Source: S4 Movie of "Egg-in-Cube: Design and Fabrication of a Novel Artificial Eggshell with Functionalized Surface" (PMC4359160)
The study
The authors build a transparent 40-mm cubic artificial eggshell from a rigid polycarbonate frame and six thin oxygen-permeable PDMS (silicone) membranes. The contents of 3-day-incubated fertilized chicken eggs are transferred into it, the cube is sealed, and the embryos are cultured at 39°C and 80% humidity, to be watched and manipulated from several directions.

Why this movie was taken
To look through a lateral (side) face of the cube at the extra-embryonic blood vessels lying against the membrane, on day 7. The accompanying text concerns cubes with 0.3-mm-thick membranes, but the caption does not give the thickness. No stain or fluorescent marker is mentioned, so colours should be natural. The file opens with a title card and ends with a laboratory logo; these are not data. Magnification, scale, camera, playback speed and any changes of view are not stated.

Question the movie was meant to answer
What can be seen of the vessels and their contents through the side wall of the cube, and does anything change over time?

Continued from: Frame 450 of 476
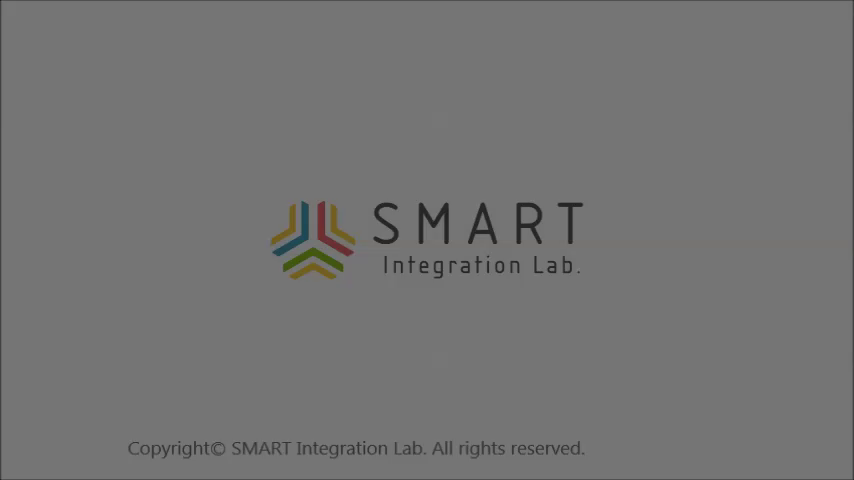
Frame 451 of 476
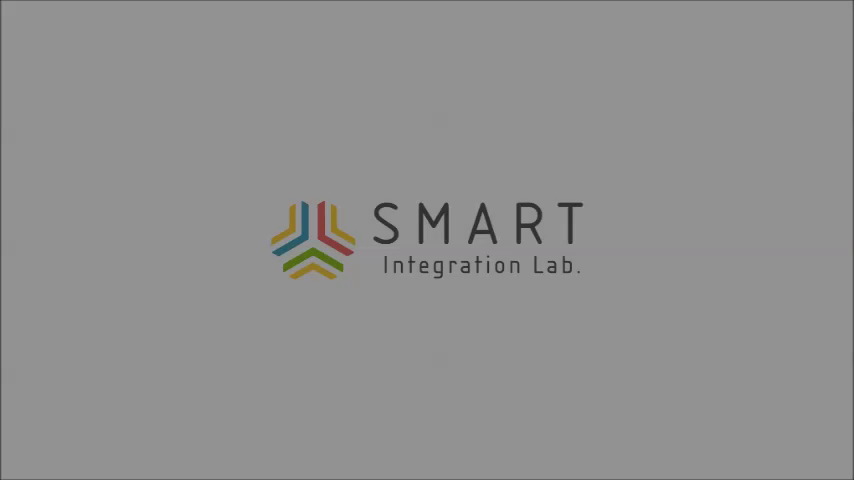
The embryo's vessels and blood remain out of view, so this interval adds nothing about heartbeat, perfusion or vessel growth. Only the closing card changes, its background brightening while the copyright line drops out. That is editing and reports nothing about blood filling, haemoglobin or the health of the embryo.

The reading from the vessel footage is unchanged: red cells passed unevenly through the fine channels and drained into a collecting vein on day 7, while the larger vessels stayed filled and the layout held. A beating heart is the best explanation of the shared rhythm in their flow, though it was inferred and never seen.

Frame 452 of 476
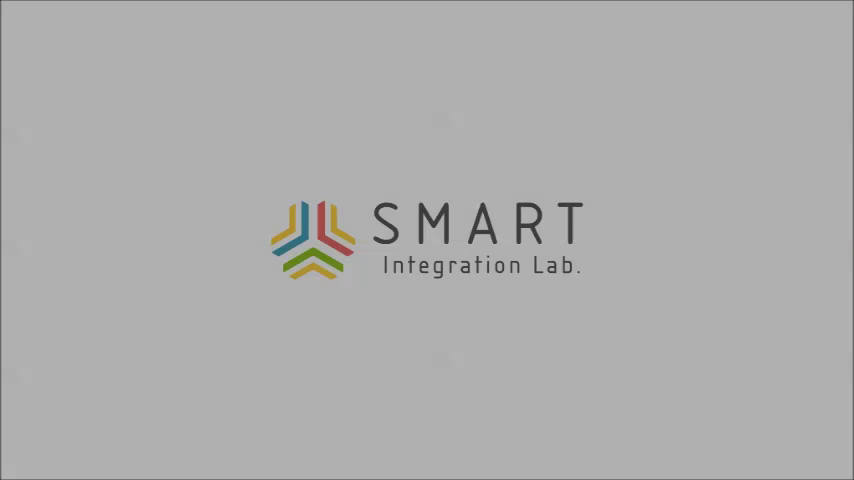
The embryo's vessels and blood are still out of view, so this interval neither adds to nor weakens the evidence for perfusion on day 7. Only the closing logo card brightens as its fade-in continues, which is editing and has no counterpart in red-cell filling, haemoglobin or the embryo's condition.

The biological reading therefore still rests on the earlier vessel footage, where fine channels carried varying loads of red cells through a stable layout into a collecting vein, probably driven by a beating heart. Membrane of origin, real-time flow speed and oxygen transfer through the PDMS remain undetermined.

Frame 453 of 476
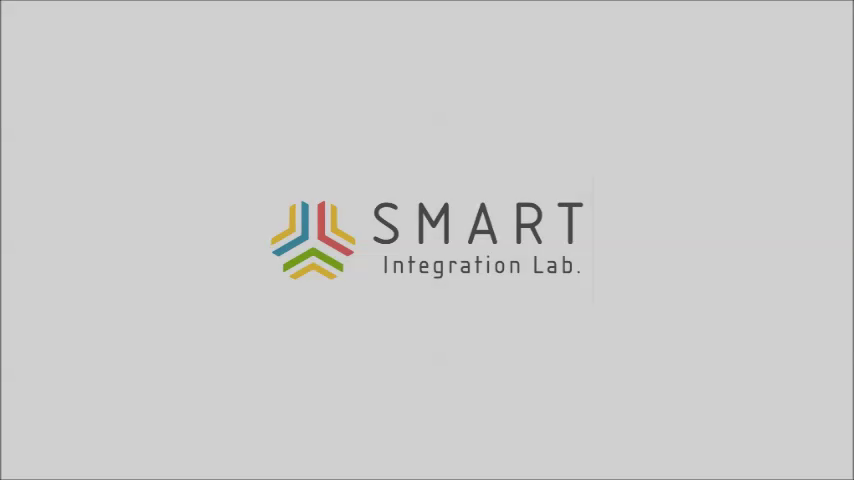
The embryo's vessels and blood remain out of view, so this interval gives no new evidence about perfusion, heartbeat or vessel growth on day 7. Only the closing logo card brightens further, an editing fade that reports nothing about red-cell filling, haemoglobin or the embryo's condition.

The earlier reading is neither strengthened nor weakened: red cells passed unevenly through existing fine channels into larger, steadily filled veins, with a beating heart as the inferred, unseen driver. Membrane of origin, real-time flow speed and oxygen transfer through the PDMS are still undetermined.

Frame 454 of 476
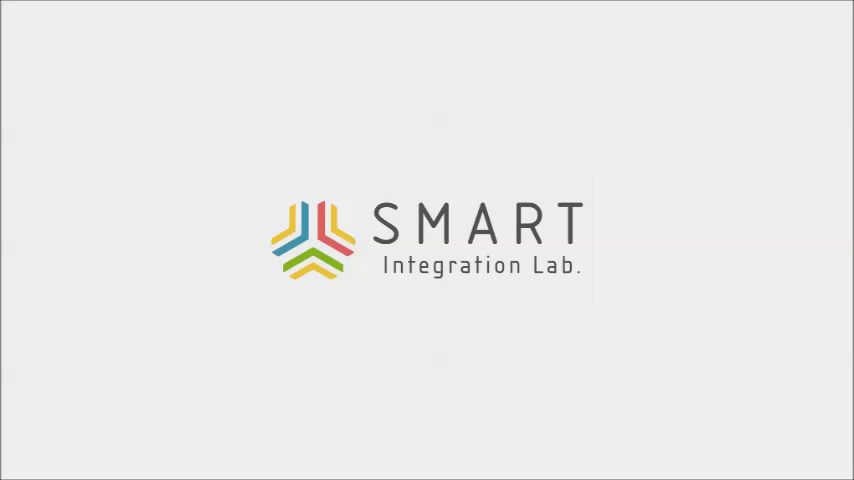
The embryo's vessels and blood are still out of view, so this interval shows nothing further about perfusion, heartbeat or vessel growth on day 7. Only the closing logo card brightens again as its fade-in nears completion, an editing change unrelated to red-cell filling, haemoglobin or the embryo's condition.

The reading from the vessel footage therefore stands as it was: red cells moved unevenly through existing fine channels and drained into a collecting vein, most likely because an unseen, beating heart was perfusing the bed. Membrane of origin, real-time flow speed and oxygen transfer through the PDMS remain undetermined.

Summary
By day 7, a chick embryo's heart drives blood through vessels outside its body, which take up yolk nutrients or exchange gases. This is known from other work; the heart is not seen here. The title cards cut to vessels at frame 151. Blood then fills a trunk about 110-115 µm wide, paler branches about 40-55 µm wide and a fine mesh, with haemoglobin probably giving the contrast. From frames 151 to 446 the layout holds while blood flows through it. Red cells move along fine channels at about 2.5-5 µm per frame and drain into the side branches and trunk. The left branch carries blood into the trunk at roughly 20-30 µm per frame, and the right branch runs alongside the trunk in the same direction and closes in on it. The trunk is therefore a collecting vein by flow. Red-cell loading is uneven: one column breaks into moving beads by frame 322, a dense column advances along a faint route toward the left branch at about frames 260-345, and a plasma gap travels down another vessel at about frames 325-385. Speed in separate channels rises and falls together about every 8.6 frames, probably the heartbeat. The vessel footage ends at frame 446. Playback speed is unknown, so frame numbers cannot be converted to biological time with certainty.

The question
The movie answers this well for flow. Through the side wall, it resolves blood-filled vessels from trunk to fine mesh and, less certainly, beads about the size of single red cells or small groups. Vessel contents change throughout: red cells and plasma gaps travel through fixed channels, always toward the same veins. That shows perfusion on day 7, with a shared rhythm that fits a beating heart. No wall pulsation, growth or remodelling was visible. Absolute speed, membrane of origin and oxygen transfer through the PDMS are not established, and no feeding artery was identified. The title cards and logo frames (447 onward) add nothing.

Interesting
The fine channels that drain into the veins share a beat, their speed varying by roughly 10-15% every 8.6 frames. Chick hearts average about 150 beats per minute on day 4 and 222 on day 10 (PMC6891743), so this would fit real-time playback at about 20-30 frames per second. The heartbeat may thus reach through the capillaries to the venous side. I am fairly confident of the rhythm, less of its source, because the heart is out of view. Filming the heart and this bed together, with a known frame rate, would test it.

Fine channels carry dense columns, beads and long plasma gaps while the large vessels stay full. Red cells and plasma may split unevenly at junctions, as in other microvascular beds; in the mesh right of the trunk, one incoming stream divides between trunk and right branch. I am sure of the moving columns, less of their cause. High-speed tracking of labelled red cells with a plasma tracer would test it.

A dark spot persists in one small vessel. Red cells leave it along a narrow segment into the left branch, yet the wider part above it shows no moving detail. The lumen may turn upward from a deeper feeding vessel; partly stalled cells are a weaker alternative. I favour the turn with moderate confidence. Focal stacks or confocal imaging of labelled plasma would show it, and markers such as ephrinB2 and EphB4 would check which vessels are arterial or venous.

